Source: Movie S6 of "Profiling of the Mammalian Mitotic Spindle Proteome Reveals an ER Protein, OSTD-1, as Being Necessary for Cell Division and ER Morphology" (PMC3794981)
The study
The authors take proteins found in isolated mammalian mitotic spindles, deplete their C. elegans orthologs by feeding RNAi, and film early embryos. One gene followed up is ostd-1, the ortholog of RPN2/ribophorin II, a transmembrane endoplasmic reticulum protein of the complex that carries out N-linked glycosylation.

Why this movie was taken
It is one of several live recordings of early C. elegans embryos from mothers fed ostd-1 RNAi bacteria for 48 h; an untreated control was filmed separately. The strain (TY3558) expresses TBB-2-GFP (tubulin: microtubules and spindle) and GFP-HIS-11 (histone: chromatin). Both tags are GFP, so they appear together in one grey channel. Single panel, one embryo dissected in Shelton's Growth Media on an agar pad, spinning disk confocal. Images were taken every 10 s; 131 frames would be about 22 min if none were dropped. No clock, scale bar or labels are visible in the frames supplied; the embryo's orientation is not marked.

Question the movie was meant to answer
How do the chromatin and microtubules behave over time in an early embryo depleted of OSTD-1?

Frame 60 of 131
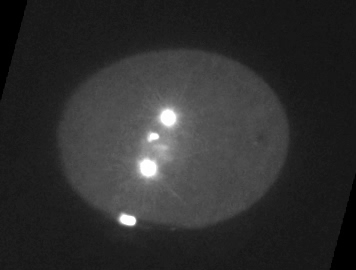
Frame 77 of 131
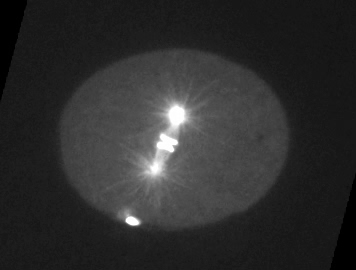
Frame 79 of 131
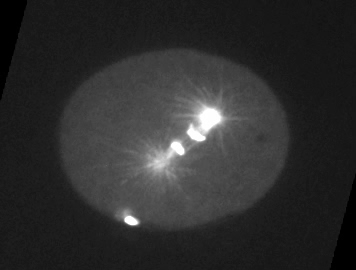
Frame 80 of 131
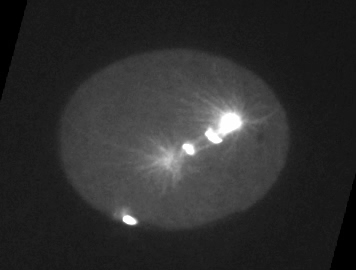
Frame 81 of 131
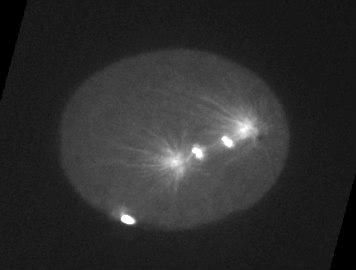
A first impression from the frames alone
Spindle stays transverse through metaphase, then swings to the long axis only in anaphase, on a near-normal mitotic clock. Seen: the pole-to-pole axis is only 10-20 degrees from transverse from envelope opening (about frame 58) to chromatid separation (75-77). It then turns to nearly 50 degrees by frame 79, 60 by frame 80 and about 85 by frame 88. The earlier notes put the control near the long axis at metaphase. Known: centration/rotation in prophase and cortical pulling in anaphase use overlapping dynein machinery but are regulated differently, and cortical pulling normally rises at anaphase. Inference: envelope opening to anaphase takes roughly 3 min, which is not grossly prolonged, so positioning seems uncoupled from cell-cycle progress. The late swing looks like rescue by the anaphase rise in pulling. Loss of OSTD-1 might specifically weaken prophase rotation (ER drag, the envelope-centrosome link or polarity timing) rather than force generation in general.

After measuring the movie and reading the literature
Crosswise spindle swings into line at chromosome separation
In one worm embryo treated to remove an endoplasmic reticulum protein, the division spindle formed crosswise, stayed crosswise until the chromosomes parted, and then swung onto the embryo's long axis within about a minute or two; the paper's panels show this late correction but its text, as far as read, does not describe it.

The tests that would settle the cause could not be run: 3D angle in many embryos, loss of cortical pulling, polarity and ER markers in the same embryo, and rescue. What follows is one measured embryo with comparisons.

In a normal worm zygote the pronuclei and their centrosomes move to the centre and turn a quarter circle before the nuclear envelope opens, so the spindle forms along the long axis. Here the complex centred, to about 44% of embryo length, but its axis stayed crosswise.

Pole tracking confirms the first reader. The axis lay 67-83 degrees from the long axis from about f58 to f77, when the sisters first parted, then 43 degrees at f79, 25 at f81 and 5 at f88. A small turn, from 83 to about 68, came one or two frames before visible separation; a similar value at f60 suggests wobble. The control was aligned at least 40 seconds before separation. Depth tilt cannot explain this, because the component along the long axis was only 7-21 pixels, against 47-64 in the control.

Among four readable treated embryos, one is measured to correct this late and one (S2) appears to by eye. S5 started near 50 degrees but corrected during metaphase, and S3 was aligned. S7 was not testable. Late correction is therefore a feature of individual embryos, not established for the treatment.

The swing coincides with elongation and a posterior shift; one pole moved about 70 pixels and the other about 20. The polar body barely moved until f80, so whole-cell rotation is unlikely for the first half. Cortical dynein as the motor is inference. Against a rotation-only fault, the metaphase spindle was shorter than the control's (52 against 63-64 pixels), which, unless due to tilt, suggests weaker pulling beforehand. The control is almost as round (1.34 against 1.28), so shape alone is a poor explanation.

Envelope opening to separation took about 3.2 minutes against about 2.7, by eye, one embryo each; an automatic check failed. The paper reports a longer cycle overall. Uncoupling from the cell cycle is not supported.

The paper shows this embryo in Fig 3B k-o and plots metaphase angle for ten embryos, 32.4 against 4.2 degrees. Crosswise metaphase is published; the correction is visible in the panels but not described in the text read. Failed rotation with later recovery is known from dynactin mutants, and C. inopinata centres with limited rotation. What is left is a measured time course of a known kind of behaviour.

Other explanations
1. Embryo shape or mounting. Ratio 1.28 here, about 1.34 for the control from edges (229 x 171 px), 1.54 for S5. A control of similar shape aligned before anaphase and the more elongated S5 was also tilted. Sole cause about 10%, contributor about 35%. One control only.
2. Projection of an already aligned spindle: excluded by the small AP component; under 3%.
3. Whole-cell rotation driven by the cytokinetic ring (PMC11194556, AB cell). The swing reached 31 deg by f80, before clear ingression; the polar body moved about 3 px between f76 and f80 and most of its roughly 13 px later. It lies outside the cell and is an imperfect tracer. First half about 7%; may add to the last 20-30 deg.
4. Passive alignment by elongation against the walls: spindle 57-66 px long at f77-79 in a cell about 178 px wide, so not yet in contact; about 10%.
5. Weak or late polarity or pulling before anaphase rather than a rotation-specific fault. The short metaphase spindle fits; about 40%, not separable from a rotation fault here.
6. General damage from poor glycosylation, eggshell or osmotic defects as the upstream cause (OST knockdown embryos are osmo-sensitive, PMC3653792): at least as likely as a specific effect; not tested.
7. Chance variation in untreated embryos: about 5%; the paper's 10 controls are all 1-8 deg at metaphase.

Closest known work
Nearest: PMC3794981 (source, opened) - same embryo, same metaphase misalignment; lacks the late correction in words. 
PMC5552355 (opened, passages): dynactin p150 CAP-Gly mutants and gpr-1/2 RNAi have defective rotation in the C. elegans zygote; in all the dynactin mutants orientation recovers in prometaphase and is largely aligned at anaphase onset, with robust pulling. Same: failed rotation, later recovery. Differs: recovery is earlier (like S5) and, in the CAP-Gly mutants, centration is also slow.
PMC13712525 (opened, passages): C. inopinata overcentrates (spindle forms at 42%) with limited rotation (54 deg). Same: centring without full rotation. Differs: species, milder angle.
PMC12426773 (opened, passages): atx-2 zygotes often form transverse P0 spindles at the posterior, with eggshell defects; no late swing described in what was read.
PMC11194556 (opened, passages): late alignment in the AB cell by ring-driven rotation; different stage and mechanism.
PMC13340844 (opened, passages): zyg-8, aligned at anaphase onset, misoriented later; the reverse.
PMC3653792 (opened, passages): ribo-1/ostd-1 RNAi, osmo-sensitivity, cytokinesis and segregation defects; no rotation defect found in what was read.
Left as new: only the measured time course, i.e. correction delayed to about anaphase onset in one ostd-1 RNAi embryo (perhaps two).

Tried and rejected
Second-moment fits fail once the asters separate into two objects (main f98 on; S5 f86 and f88 on; S4 f37 on); ignored. Automatic control shape was contaminated by a neighbouring embryo (ratio 1.70) and replaced by edge coordinates. Nuclear-haze timing of envelope breakdown failed in the main movie, so the clock rests on visual staging. A dark spot tested as a cytoplasm tracer did not move at all and may be outside the cell; it proves nothing. 'Only in anaphase' as a property of the treatment was dropped because S5 and S3 contradict it. Searches found no paper on ostd-1 and late correction; title-and-abstract search is a weak negative.

